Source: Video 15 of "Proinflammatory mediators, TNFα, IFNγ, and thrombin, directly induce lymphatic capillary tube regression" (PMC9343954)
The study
The authors grow human dermal lymphatic endothelial cells (LECs) in serum-free 3D collagen or fibrin gels, where they assemble into tube networks, then add proinflammatory mediators and drugs and film the cultures.

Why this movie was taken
It is one of a set comparing drug mixtures in fibrin gels. LECs were cultured for 48 h with five growth factors and four drugs (FIST: forskolin, IBMX, SB239063, tubacin). The medium was then changed to one with TNFα, IFNγ and thrombin plus the mixture FISTchSB2K (forskolin, IBMX, SB239063, TCS HDAC6 20b, SB415286, SB431542, K02288). Single panel, unstained greyscale transmitted light, no fluorescent marker, ×10 objective. It covers 48-72 h of culture; images were taken every 10 min and shown at 12 frames/s. File frame count does not match this exactly, so time per frame is uncertain. No clock or scale bar is seen in the first and last frames.

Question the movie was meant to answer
What happens to the LEC network over the 24 h after mediators and this drug mixture are added together?

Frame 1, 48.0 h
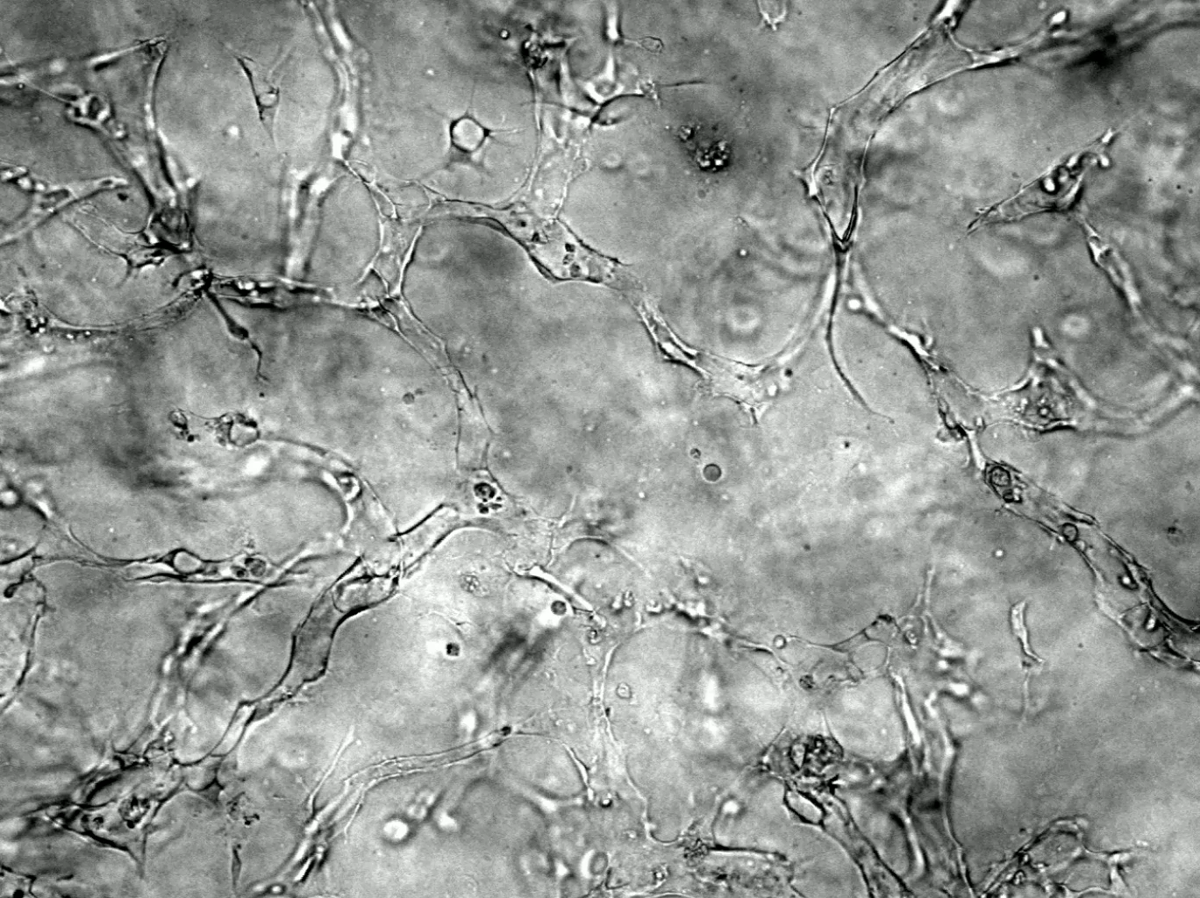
After 48 h in fibrin, the lymphatic endothelial cells have built a branched network. Many segments show two sharp parallel walls around a clear interior, as expected of a lumen, though transmitted light cannot prove that each one is hollow or connected. Thin processes, probably sprouts or exploring cell extensions, reach into the gel from several cords. A few cells remain solitary, including a rounded one with fine radial protrusions. Round vesicles and dark granular clusters in and beside the tubes may be vacuoles, dying cells or trapped debris. Blurred segments lie at other depths.

Such tubes depend on cell-cell junctions, grip on fibrin, and a balance between actomyosin tension and the microtubules that support long cell shapes. In other endothelial work, TNFα and IFNγ drive inflammatory signalling and can promote junction loss and death, while thrombin activates Rho-dependent contraction. The drug mixture opposes this at several points: forskolin and IBMX raise cAMP, SB239063 blocks p38, TCS HDAC6 20b should preserve tubulin acetylation, SB415286 inhibits GSK-3, and SB431542 and K02288 block TGFβ/activin and BMP type I receptors.

The test is whether the tubes persist, retract or remodel. This frame is the baseline, with the network extended and largely continuous.

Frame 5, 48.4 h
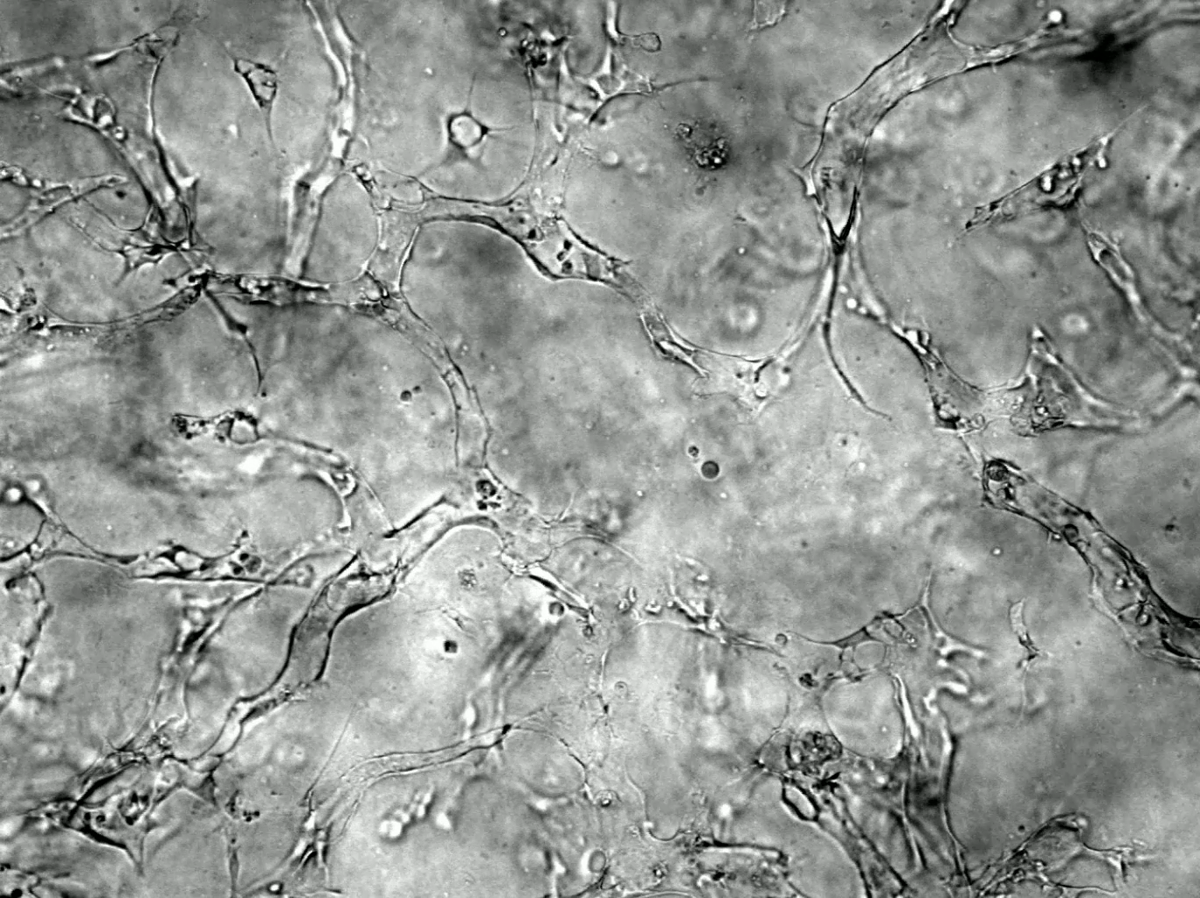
The network holds its overall layout through the first half hour or so, but a few weak links are giving way. The clearest is beside the wide tube on the right: the stout cell bridge joining its upper end to the neighbouring cells draws out into fine strands, while cell material gathers at both ends and the tube's tip becomes blunt. The short link at the base of the curved side branch thins similarly, and the slender vertical cord in the lower centre loses much of its outline, though a small focus change could contribute there.

Cell bodies pulling apart and leaving thin tethers suggests local contraction or loosened adhesion. Thrombin acts on Rho within minutes in other endothelial cells, so it is a plausible cause, but ordinary remodelling or the medium change could do the same. The wide tubes keep their walls and clear interiors, so there is no general collapse, as expected if raised cAMP is restraining contraction. One solitary spindle cell near the upper left becomes broader and more compact, while other cells keep their long processes.

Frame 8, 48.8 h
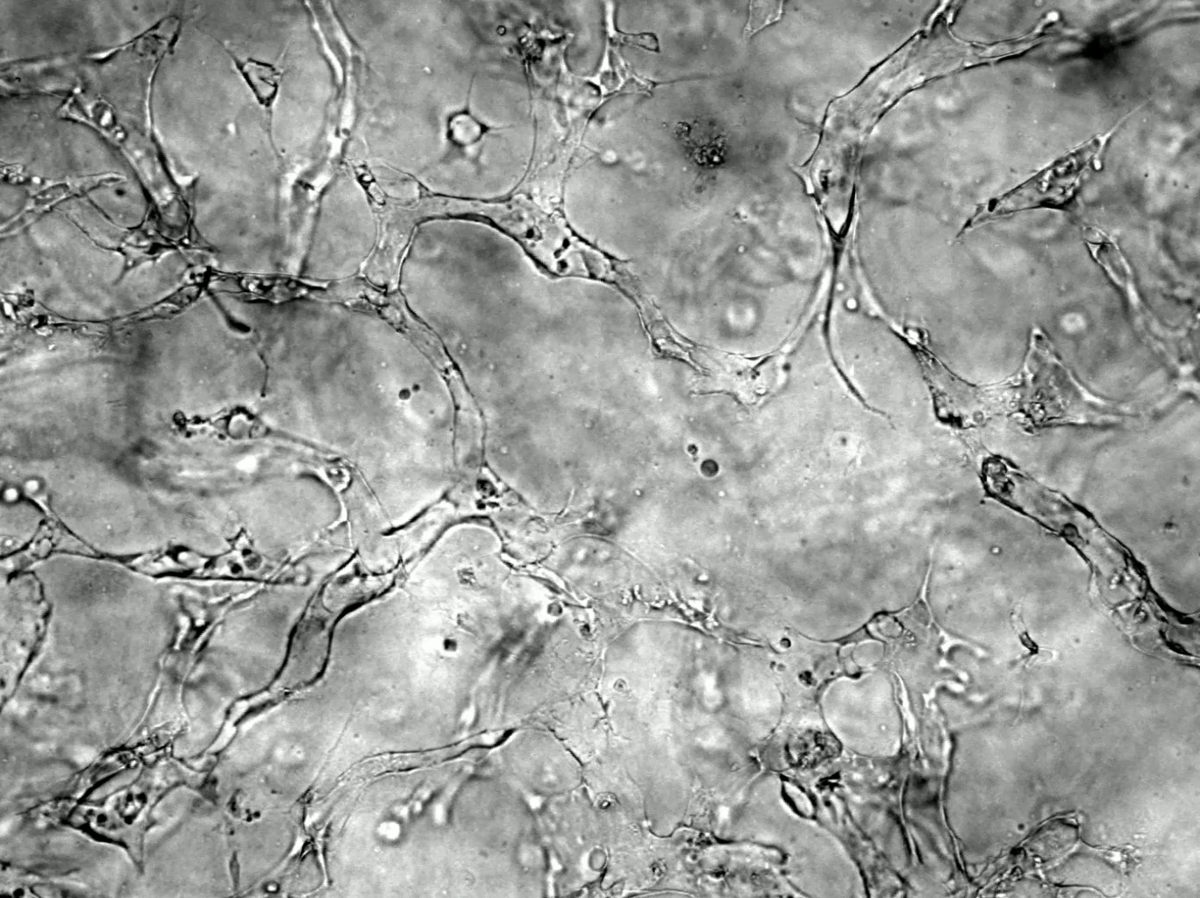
The network stays connected in its main tubes while individual cells pull in their weakest extensions. The short side process below the left-hand junction shows this best: its cell material draws back into a dark, club-shaped stub, leaving a fine thread out to the old tip. The thread is probably a retraction fibre still gripping fibrin, which suggests that contraction outpaced detachment. A small solitary cell left of the lower end of the wide right-hand tube also compacts as its pale extension fades.

Other cells do the opposite. The spindle-shaped cell at upper right fills out into a broader, clearly edged body, and the cell sheet in the lower right frames a rounder, smoother-edged gap, consistent with tension along its margin. So the response is mixed remodelling, not uniform contraction.

The wide right-hand tube keeps its walls, and its thinned link has not clearly parted, with faint strands still crossing. Persisting drug-supported junctions and microtubules could explain this, but without an untreated control here that remains a guess.

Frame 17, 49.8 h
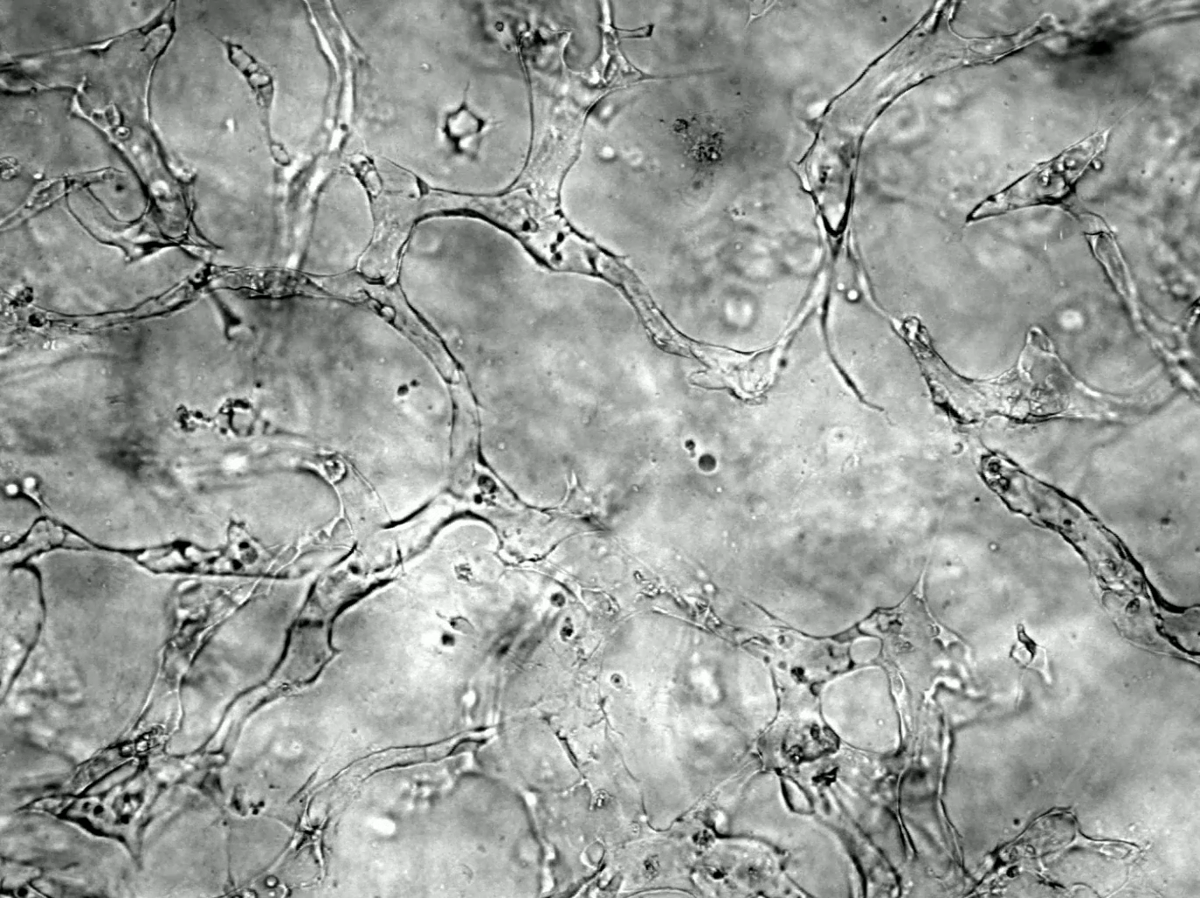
Over this hour the main tubes hold and several parts of the network spread, so the early pull-back is not growing into collapse. Cells at the upper-left fork fill in as a smooth-walled sheet, and those beside the central junction widen a thin sprout into a broad, sharp-edged web. The spindle cell that had compacted re-extends toward the neighbouring tube. Such spreading needs renewed grip on fibrin and suggests that contraction is not dominating here.

The right side loses more. The cell cord from the upper-right neck to the right-hand cells narrows to a thin strand by 49.8 h, as cell material gathers into a finger-like stump at its far end; slight defocus may exaggerate this. The wide right-hand tube stays blunt, with its former link now barely traceable and probably broken. The right-hand cells are therefore weakly held on two sides.

In the wall of the lower-left tube, a cell probably enters metaphase: a diffuse dark patch sharpens into a narrow bar by 49.1 h and stays in place. Only chromosome separation would confirm this, since a fold could look similar. Nearby, the wall pushes out a small point. The club-shaped stub shortens and its thread disappears.

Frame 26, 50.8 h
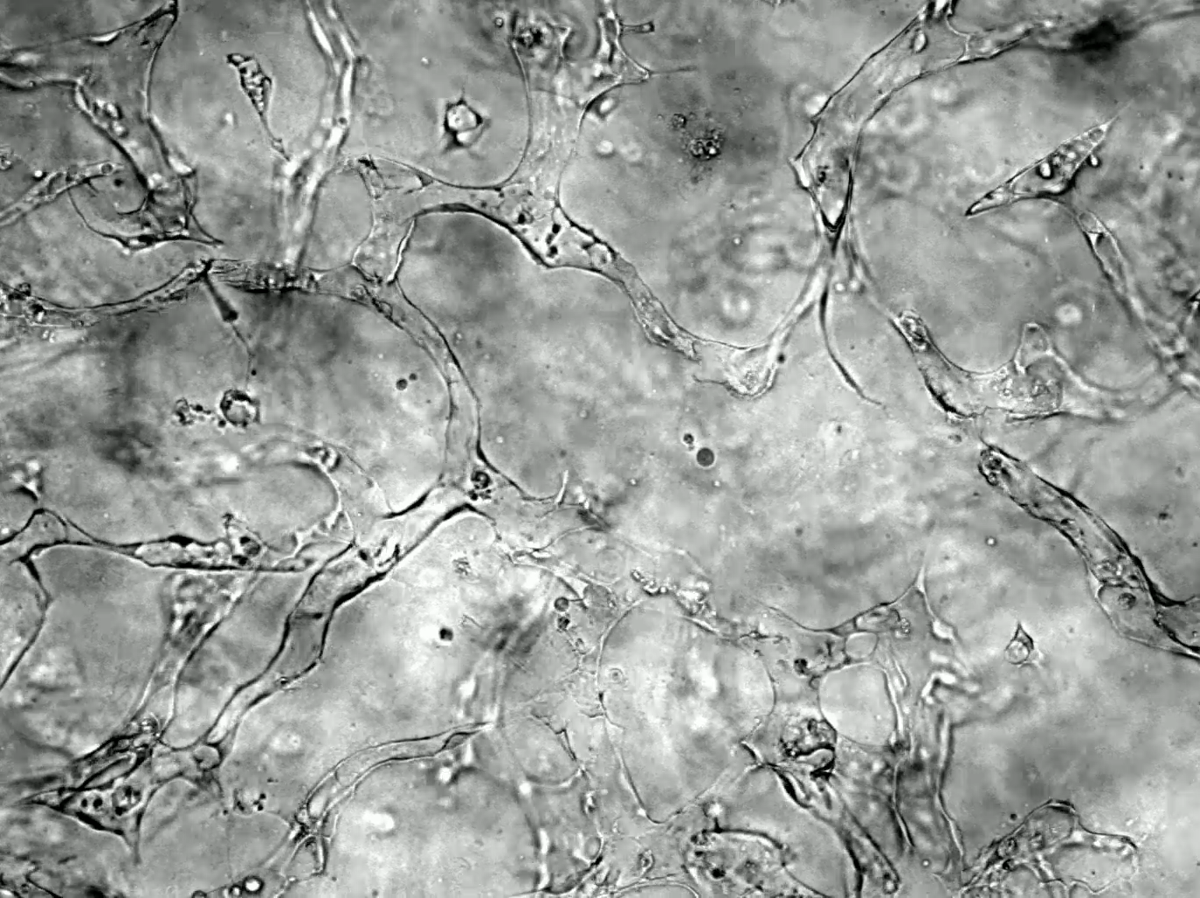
The tube network holds while several isolated cells retract, which suggests that cells joined in tubes resist the pull-back better. The upper-left spindle cell draws its body up again and leaves a thin tail. The vacuolated cell above the curved side branch loses its tapered process by about 50.5 h and rounds up, and the small cell below the central junction shrinks to a dark remnant. Tube cells share junctions and longer anchorage to fibrin, so contraction would probably round single cells first; early death in some is possible.

The presumed metaphase plate has not divided. The bar stays in the lower-left tube wall for more than an hour and a half without separating, and it thins rather than splits from about 50.6 h. In HeLa cells, SB415286 delayed chromosome alignment, but aligned plates still entered anaphase after about 11 minutes on average [PMC1976608]. A complete plate should therefore have divided, leaving an incompletely aligned plate or, more likely, a fold or cell edge. The nearby wall point has smoothed away, so it was a transient protrusion.

The club-shaped stub narrows and lengthens, with a thread visible beyond it again, so the earlier thread may only have left focus, though a new extension is possible.

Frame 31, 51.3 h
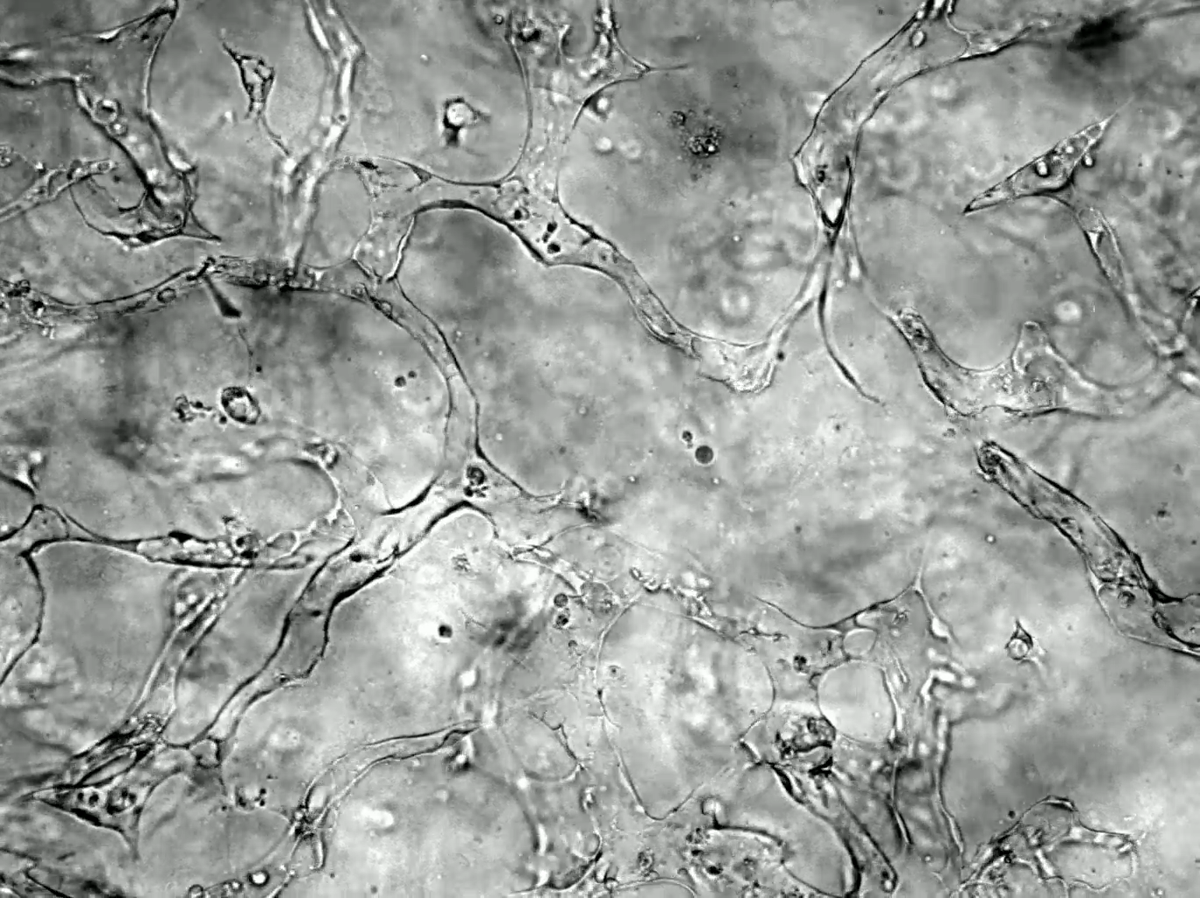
The tubes still hold together while their loose ends and the solitary cells go on remodelling. The wavy central tube retracts the small process at its lower end into a more rounded foot, and the web beside the central junction loses its upturned spike, so cells tidy these free margins without pulling the tubes apart. The vacuolated cell and its star-shaped neighbour higher up become more compact, the latter losing some of its corners.

The upper-left spindle cell is clearly alive: after drawing up its body, it pushes out a pointed process at the end opposite its tail. Its repeated shortening and re-extension fits cycling contraction and protrusion better than a one-way, thrombin-driven collapse.

The bar in the lower-left tube wall still has not separated, roughly two hours after it sharpened. A fold or junctional edge now seems likelier than metaphase, although mitotic arrest is not excluded. The granular cord beside it gains sharper walls, possibly through a depth shift.

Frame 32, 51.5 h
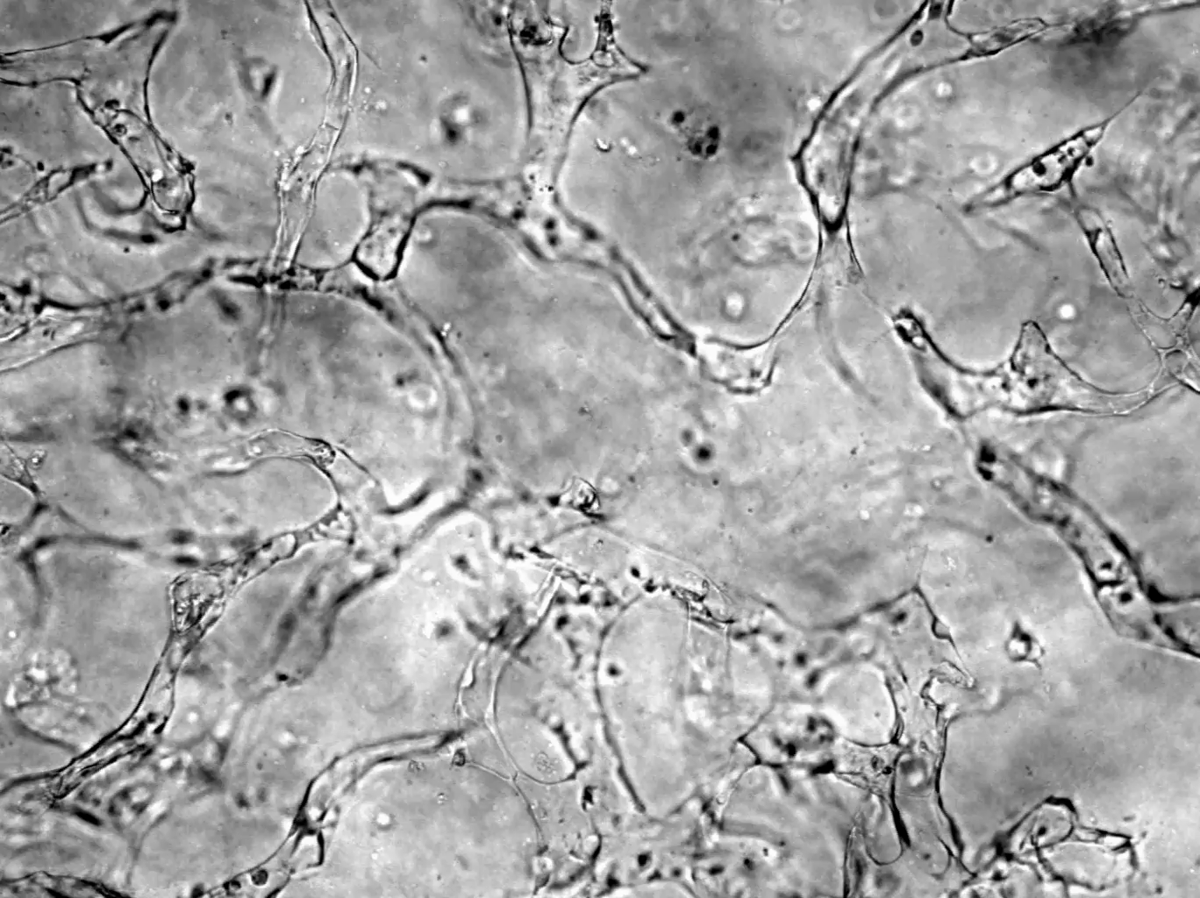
The network shows no convincing change in shape over this short interval; the abrupt difference is mostly a focus shift to another depth, since sharp and blurred structures swap across the whole field while the main tubes keep their positions. Fading of the solitary cells, the club-shaped stub or the disputed bar in the lower-left tube wall therefore cannot be read as retraction, death or division.

The new plane shows more of the lymphatic network's three-dimensional build. The granular cord beside the lower-left tube now has two clear walls and seems to run on into the curved side branch, probably passing the wider tube at a different level. In the lower centre, a cord also resolves into a narrow two-walled segment, so its thinning in the earlier notes was probably at least partly loss of focus. The blunt right-hand tube now nearly meets the cell above it, making its presumed break less certain.

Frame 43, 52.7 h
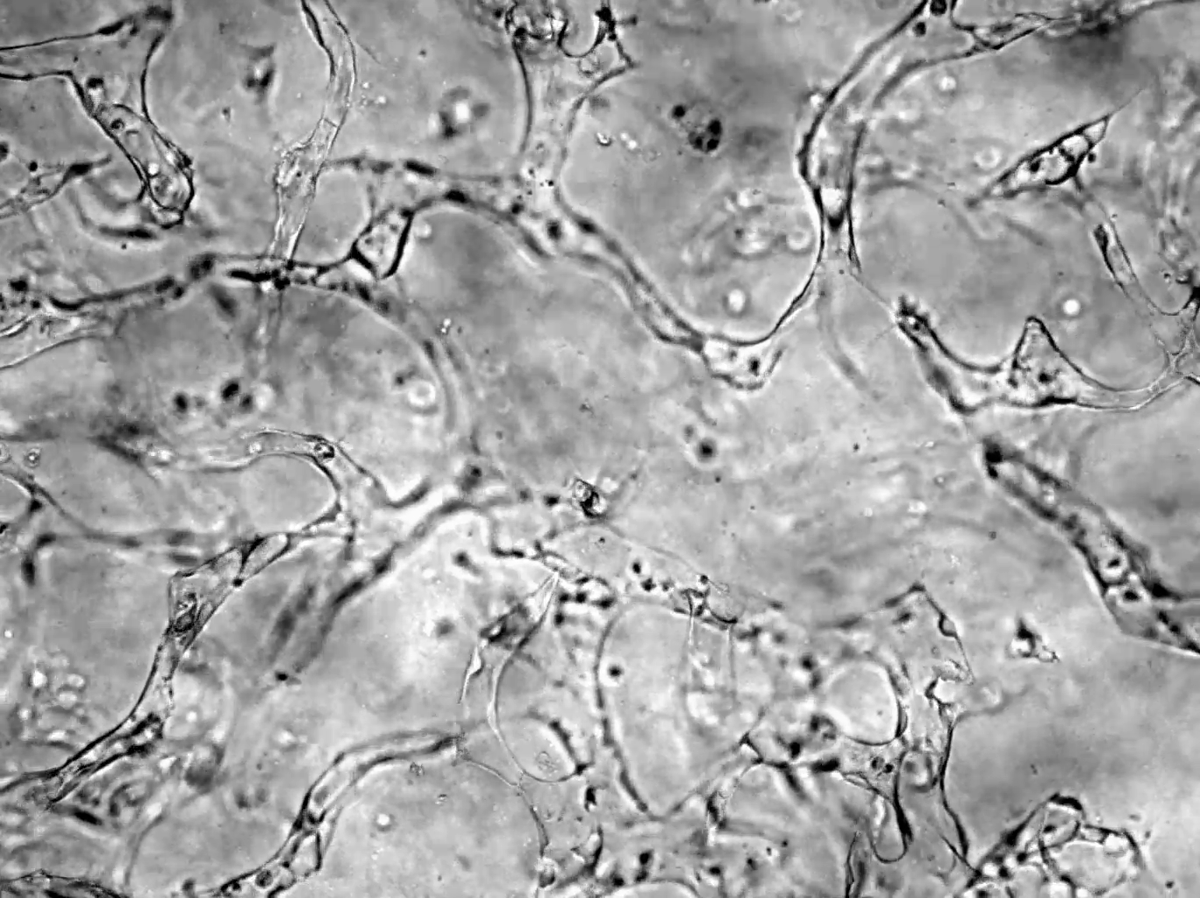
The tubes stay in place and keep their walls while cells remodel locally, so almost five hours after the mediators were added there is still no general collapse. In the tapered neck of the upper-right tube, a clear pocket opens behind a curved boundary. The spindle cell beside it goes from many small inclusions to fewer, larger clear ones. In other 3D endothelial cultures vacuoles fuse to build lumens, so both changes could be lumen growth, but stress vacuolation or folded membrane could look similar.

Below the neck, the finger-like cell process roughens into tiny projections at its tip, where a fine strand still spans the gap to the neck. That suggests protrusion along a surviving tether. The blunt right-hand tube end has not visibly rejoined the cell above, leaving its connection unresolved.

Other edges withdraw: the spur on the upper central junction shortens, and one slender lower-central strand now tapers to a point. Small solitary cells also reshape, one compacting and another gaining a tail, so restraint of contraction, if present, is incomplete.

